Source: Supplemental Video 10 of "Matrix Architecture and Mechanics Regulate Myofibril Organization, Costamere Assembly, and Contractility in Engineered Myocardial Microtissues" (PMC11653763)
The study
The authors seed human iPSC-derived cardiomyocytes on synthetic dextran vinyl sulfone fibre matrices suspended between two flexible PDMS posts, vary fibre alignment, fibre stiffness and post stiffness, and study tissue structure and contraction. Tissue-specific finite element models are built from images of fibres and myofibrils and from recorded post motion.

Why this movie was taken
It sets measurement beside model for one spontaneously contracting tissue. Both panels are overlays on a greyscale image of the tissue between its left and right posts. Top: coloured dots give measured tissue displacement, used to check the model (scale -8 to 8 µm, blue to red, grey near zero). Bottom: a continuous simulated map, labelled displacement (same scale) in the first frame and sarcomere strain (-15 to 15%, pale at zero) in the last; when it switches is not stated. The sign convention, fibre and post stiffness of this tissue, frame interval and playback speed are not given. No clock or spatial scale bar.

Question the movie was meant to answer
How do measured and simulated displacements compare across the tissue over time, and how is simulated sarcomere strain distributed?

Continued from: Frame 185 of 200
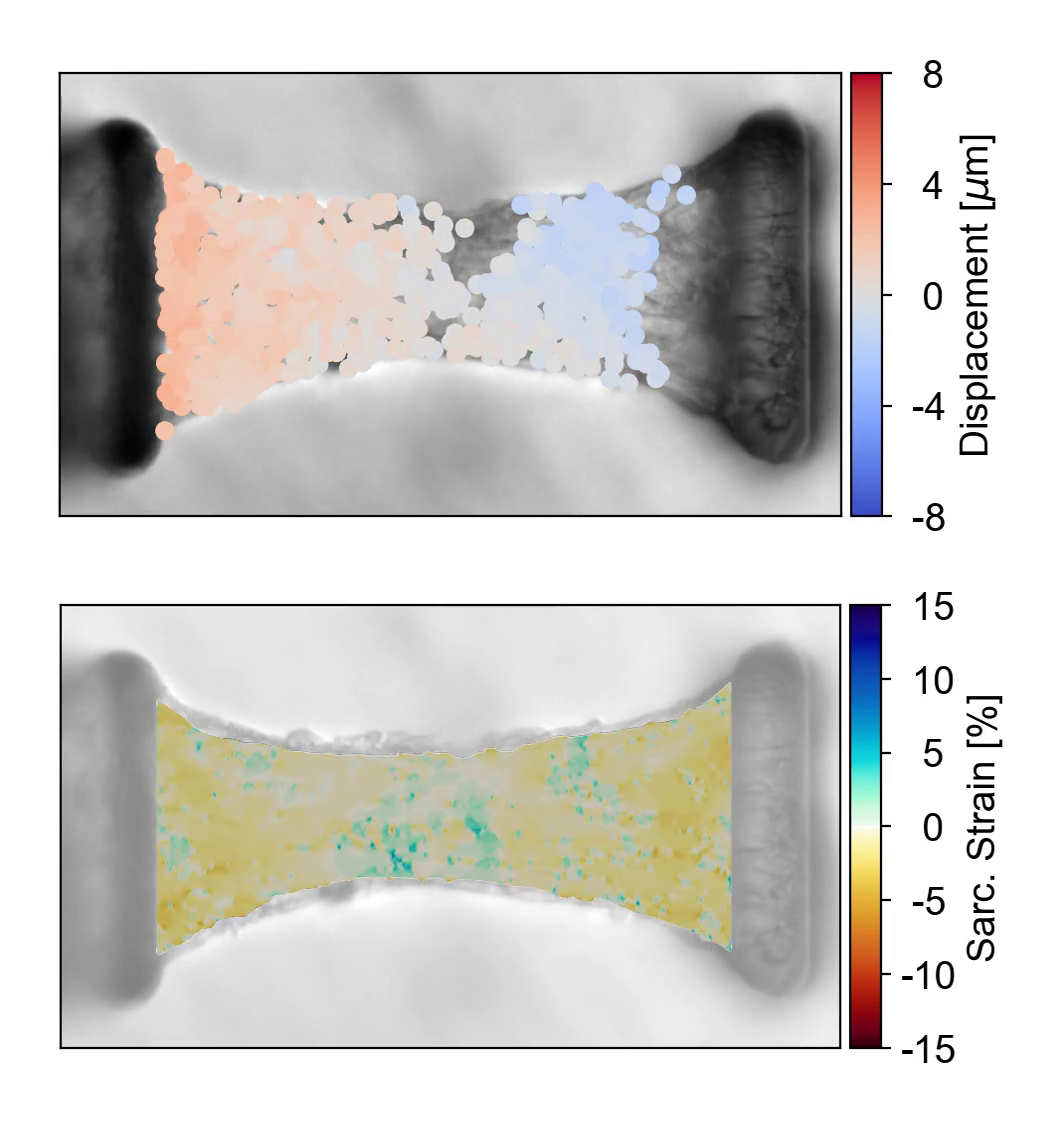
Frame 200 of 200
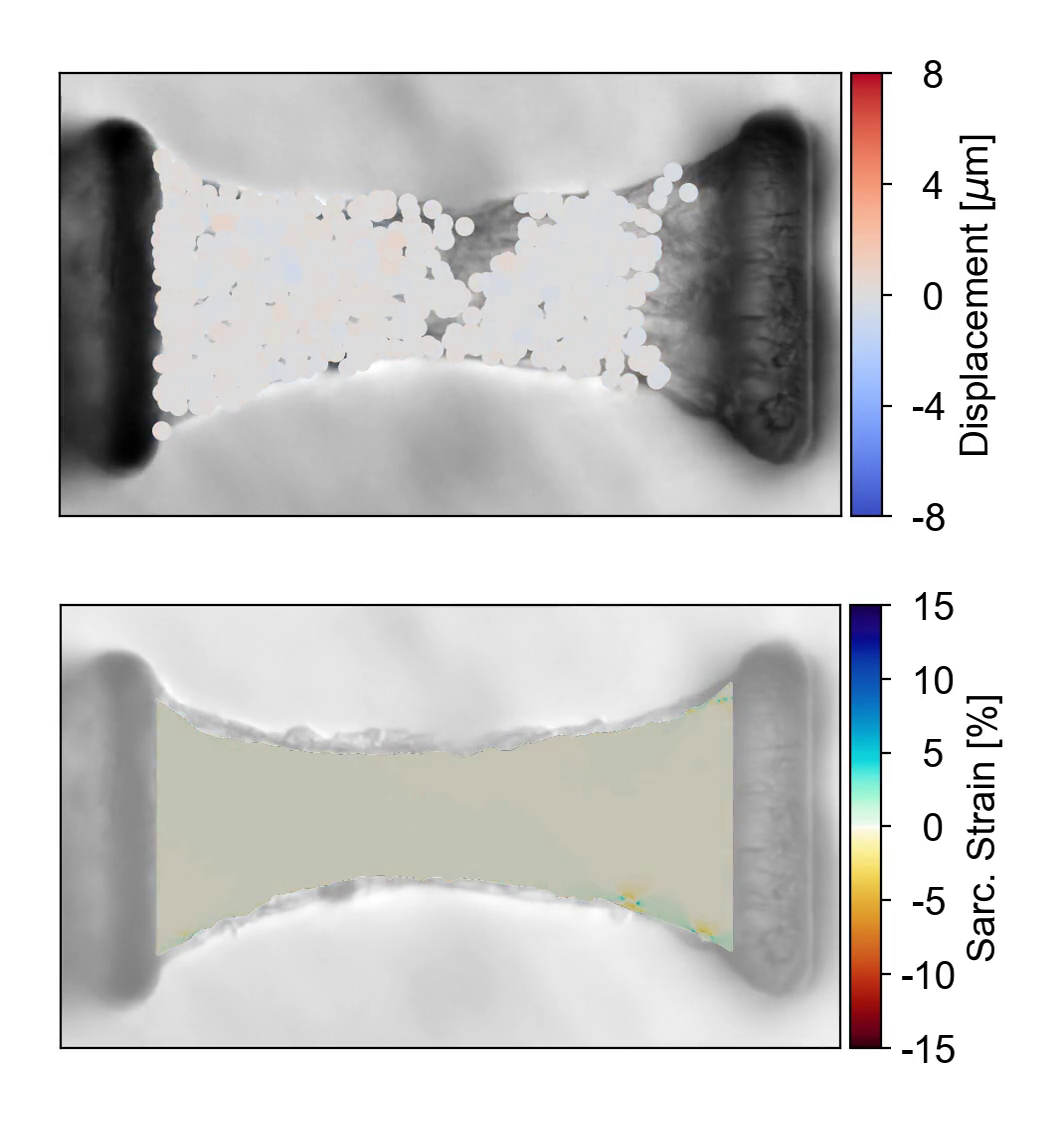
The cardiomyocytes finish relaxing and the tissue returns to resting length, probably as the last cross-bridges detach and the posts straighten. Measured tissue near the left post falls from 2-2.5 µm to about 1 µm by frame 187 and below 0.5 µm by 190, and is near zero by 193; the right side recovers with it. Recovery again slows as the restoring force fades.

Simulated sarcomeres drop to about 0.5% shortening near the posts by 187, but a faint pattern lasts until 193 and is gone by 195. The model's lead therefore disappears only in this last few percent of the tail. A nearly constant shift of 3-4 frames accounts for most of the timing mismatch, but not for this slow end or for the measured tissue's different paths of shortening and lengthening. Edge spots near the right post remain at rest, so active force does not cause them.

The lone leftward point beside the tracking gap has also faded by 187. Overall, the model captures the tissue's end-to-end pattern better than its timing or local unevenness, and its sarcomere strains remain predictions.

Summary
Human iPSC-derived cardiomyocytes contract as one mechanically coupled tissue. In cardiomyocytes generally, calcium lets myosin shorten the sarcomeres; here that pull bends both posts, whose recoil helps restore length. Four contractions are shown, with measured motion beginning near frames 12, 62, 112 and 162. Measured displacement near the left post peaks at about 5-5.5 µm (frames 27-30, 77-80, 127-130, 175-180) and returns near zero by about frames 43, 93, 143 and 193. Both ends move inward together with no visible wave, so activation probably spreads quickly relative to the sampling; in the study's calcium recordings of three other aligned tissues, calcium likewise rises from post to post within about a third of a frame. The cycles match point by point at exactly 50 frames, including their tracking residuals, so this is almost certainly one replayed beat.

From frame 101 the model reports sarcomere strain. If negative means shortening, most simulated sarcomeres shorten together, by about 2-5% at mid-span and 6-8% near the posts at peak (frames 122-126), with streaks to about 10%, while scattered weak or poorly aligned regions are probably stretched by stronger neighbours. Both patterns fade in relaxation.

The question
The movie answers this partly. Measured and simulated tissue share the main pattern: opposite inward motion at the two ends and little at mid-span (frames 19, 64, 69). The model leads by roughly 3-4 frames through rise, peak and most of the fall, reaches about 6.5-7 µm against 5-5.5 µm at the left, and misses some local unevenness. The imaged posts move in step in both panels, so the lead belongs to the simulation, not to misaligned recordings. Tracking is missing beside the right post and in a mid-tissue patch, but the right post's face moves in about 5 µm, like the left, so the untracked strip shortens too. Simulated strain is mostly shortening, strongest near the posts, with stretched patches that stay in place (frames 114-135, 160-185). No local strain measurement tests it, and replay leaves one independent beat.

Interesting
1. Stretched patches beside shortening sarcomeres could waste contractile work inside the tissue. They are clear in the model (frames 114-132), where they are fixed in place, but whether real sarcomeres stretch there is uncertain. In single iPSC-derived cardiomyocytes, sarcomere overextension is largely random from beat to beat and not limited to weak sites [PMC13574337]. Live imaging of tagged Z-discs over several beats, mapped onto the same tissue's myofibrils, would separate the two.

2. Contraction and relaxation differ in the measured tissue. Motion peaks just inside the left post during the rise, but the post-edge strip moves most during relaxation (frames 80-85, 135, 182), whereas the simulated strain map is nearly the same on rise and fall (frames 135, 160). Cells may exchange length internally through local timing or viscous differences. I am moderately sure of the pattern, not the cause. Simultaneous calcium and displacement imaging over independent beats, with myosin inhibition, could separate these.

3. Simulated shortening is weaker at the narrow waist than at the broad ends (frames 118-125). Higher load per area could explain it, but so could myofibril density or alignment; confidence in the cause is low. Simulating uniform myofibrils in the same outline, then growing tissues of different waist widths, would separate geometry from structure.

